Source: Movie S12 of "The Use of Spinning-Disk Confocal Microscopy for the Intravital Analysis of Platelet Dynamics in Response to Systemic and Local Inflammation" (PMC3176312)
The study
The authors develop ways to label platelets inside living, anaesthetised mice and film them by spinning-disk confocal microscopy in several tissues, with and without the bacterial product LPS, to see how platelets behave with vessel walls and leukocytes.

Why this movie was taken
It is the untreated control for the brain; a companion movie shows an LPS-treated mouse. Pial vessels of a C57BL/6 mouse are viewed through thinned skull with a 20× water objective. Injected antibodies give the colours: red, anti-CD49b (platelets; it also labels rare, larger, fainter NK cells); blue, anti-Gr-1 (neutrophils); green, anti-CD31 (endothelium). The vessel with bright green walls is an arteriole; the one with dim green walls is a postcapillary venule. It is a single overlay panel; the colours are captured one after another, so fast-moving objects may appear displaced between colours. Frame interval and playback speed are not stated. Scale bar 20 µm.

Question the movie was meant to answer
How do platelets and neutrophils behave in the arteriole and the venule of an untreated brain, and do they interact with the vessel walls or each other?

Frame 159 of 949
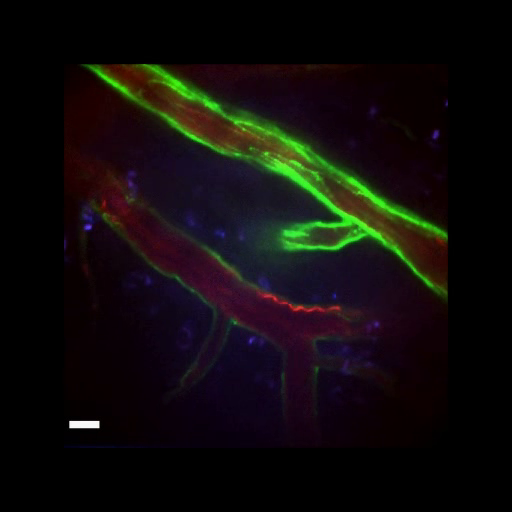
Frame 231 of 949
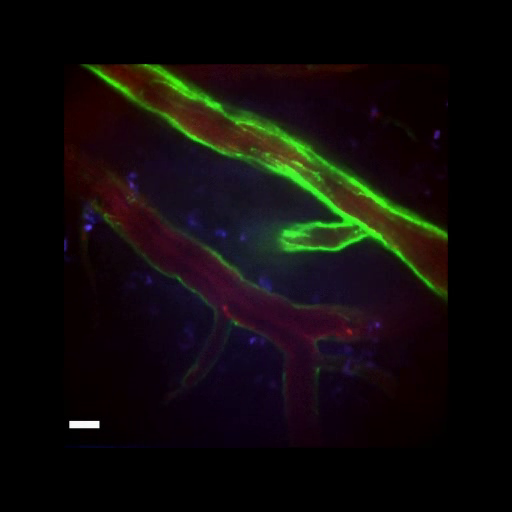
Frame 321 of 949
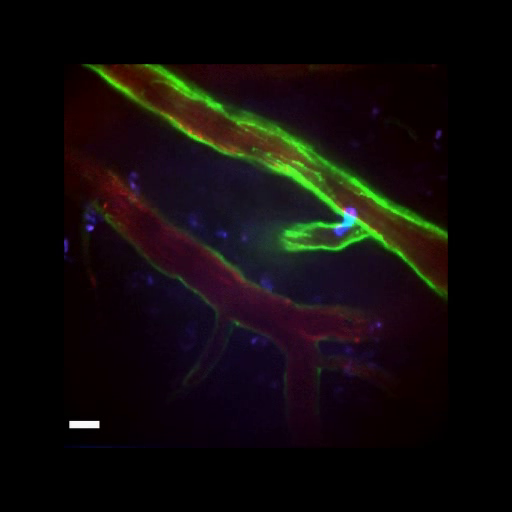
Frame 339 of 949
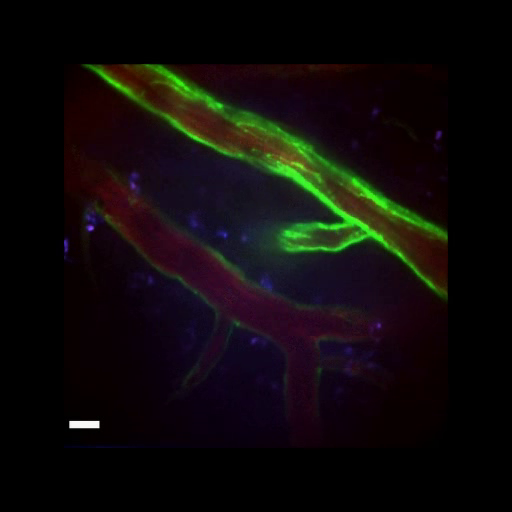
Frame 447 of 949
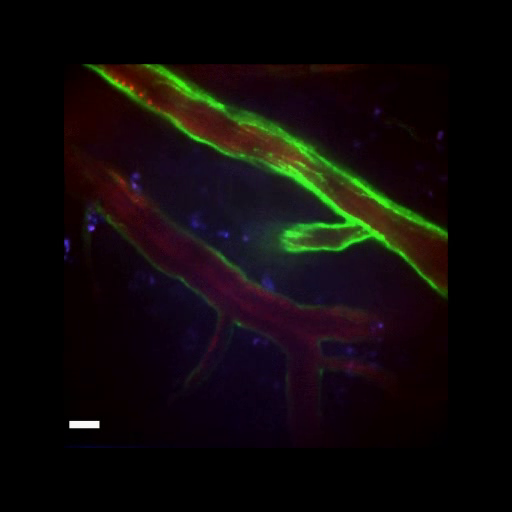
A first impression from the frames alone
Platelets and a neutrophil repeatedly touch the same few micrometres of arteriolar wall. Seen: a compact CD49b spot overlaps the arteriolar wall beside the branch point at frame 108, and another lies at almost exactly the same place at 459, each in one sheet image. Between them, the neutrophil paused with its luminal end within roughly 10 µm of that site. The rest of the arteriolar wall shows fewer compact contacts. Known: leukocyte adhesion is uncommon in arterioles, but flow dividers have disturbed or stagnating flow. Inference: this could be a fixed low-shear or mildly adhesive site in an otherwise quiet vessel, loading both cell types without inflammation. Three events are few, and the spots may be passing objects caught near the wall.

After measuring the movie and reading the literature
Platelets repeatedly pause at one arteriole branch wedge
In one uninflamed mouse brain arteriole, six of eight bright, isolated platelet spots on the branch-side wall lay within 14 micrometres of each other, at the wedge where a side branch joins, and one neutrophil briefly lay across the same wedge; why cells stop there was not tested.

What stops cells here is untested: flow direction, shear and adhesion molecules could not be measured. What is seen is a fixed place in one arteriole of one mouse.

An untreated pial arteriole should be quiet, with platelets racing through. The first reader noticed two platelet-coloured spots and a paused neutrophil beside a side branch. Both spots are far above noise, and the green wall signal barely changes beneath them. The movie holds 158 independent images, each repeated about six times. After drift correction, more spots appear at the same wedge at 99, 153, 273, 639 and, elongated, 381. A faint spot stays through four images, 69-87.

Fast platelets give rows of dots within one red exposure, typically 70 ms in this laboratory's brain settings. Spots at the wedge are mostly single and compact, so they moved little in that time (inference). Of eight bright isolated spots on the branch-side wall, six fall within 14 µm (none of 2000 shuffles). Merging likely repeats, or dropping the reader's own events, leaves p=0.00035 and 0.002. The lowest threshold gives p=0.01. The detector sees passing platelets along almost the whole wall. Against this, compact dots also occur in the lumen, and a plain persistence count scores two other wall stretches as high.

The neutrophil lay across the wedge, one end in each channel, for three images, with red spots at both ends. It looks draped over a divider. It is one event.

Other movies repeat this only partly. In the resting ear one branch mouth is occupied in 20 of 75 images, but a second branch on the same vessel lies in windows with only 3-5, and focus is limited. In the LPS brain, compact spots lie near the arteriole's Y apex in 11 of 128 images, on one side, with modest enrichment. Neither was tested against random placement.

The best explanation is a near-stagnant wedge where cells arrive, pause and leave. Red-cell studies describe apex-driven movement to the wall and lingering at bifurcations. A sticky patch remains possible.

The paper reports rare platelet-wall contacts and no adherent neutrophils here; its single arrow in the control brain field marks the venule. It does not describe this site. I found no paper mapping resting platelet touchdowns to an arteriolar wedge, in a search of open abstracts only. Faster movies of many branches with known flow direction would decide.

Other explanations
1) Local adhesive patch (VWF, P-selectin, or endothelium irritated by skull thinning or light): about 25%. For: a spot held over raw images 69-87; a very tight site; another ear branch without a hotspot argues for something local. Against: most events clear by the next raw image; the ear, with no surgery, shows a hotspot. No adhesion label, so not excluded.
2) Chance, moving platelets caught near the wall: about 7%. For: few events, one vessel, p=0.01 at the lowest threshold, compact lumen dots at 129, 591 and 693. Against: p of 0.002 or less in the other tests.
3) Optical or display artefact (green bleed, pulsation, focus, compression): about 7%. For: focus does limit the ear movie. Against: green nearly unchanged at the main events, trains seen along almost all the wall.
4) Persistent CD49b-positive cell or debris, or a seed recruiting platelets: about 6%. For: the faint spot at 69-87. Against: signal at background by 111.
For the neutrophil alone, mechanical draping seems likelier than adhesion (inference, n=1).

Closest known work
NEAREST OPENED: PMC5712576 (by passages). In arteriolar bifurcations in vivo, hardened red cells on the centre streamline meet the apex and are repositioned near the daughter wall. Same: the arteriolar apex brings cells to the wall. Differs: red cells, and no arrest in the passages read.
PMC13351919 (opened by passages): red cells linger in bifurcations in vivo. Same: transient residence at a branch. Differs: red cells; no platelet or leukocyte result in the passages found.
LEFT AS NEW: in one resting pial arteriole, compact platelet spots and one neutrophil recur at a branch wedge.
Not opened, abstract starts only: PMC11480766 (red-cell lingering in a microfluidic bifurcation); PMC11356079 (clots in artificial bifurcating networks); PMC3610295 (leukocyte-endothelium interactions after brain injury); PMC7220926 (neutrophil chemotaxis at capillary bifurcations).

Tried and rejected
Counting all wall peaks without separating dotted trains: uninformative, because one fast platelet gives many peaks. Simple persistence count: not specific and against a unique site, since wall at S=70-100 and 180-200 px scores as high as the branch (up to 9 and 7 pairs per 10 px, against 7); these are textured bright regions, but arrest there was not separately excluded. Green bleed or wall motion: not supported at the main events. First registration was poor at the branch and replaced. Flow direction: no firm sign found. LPS left-daughter and lower-trunk counts: discarded because inflamed venules lie beside or under them. Not run: a placement test for the ear and LPS movies.

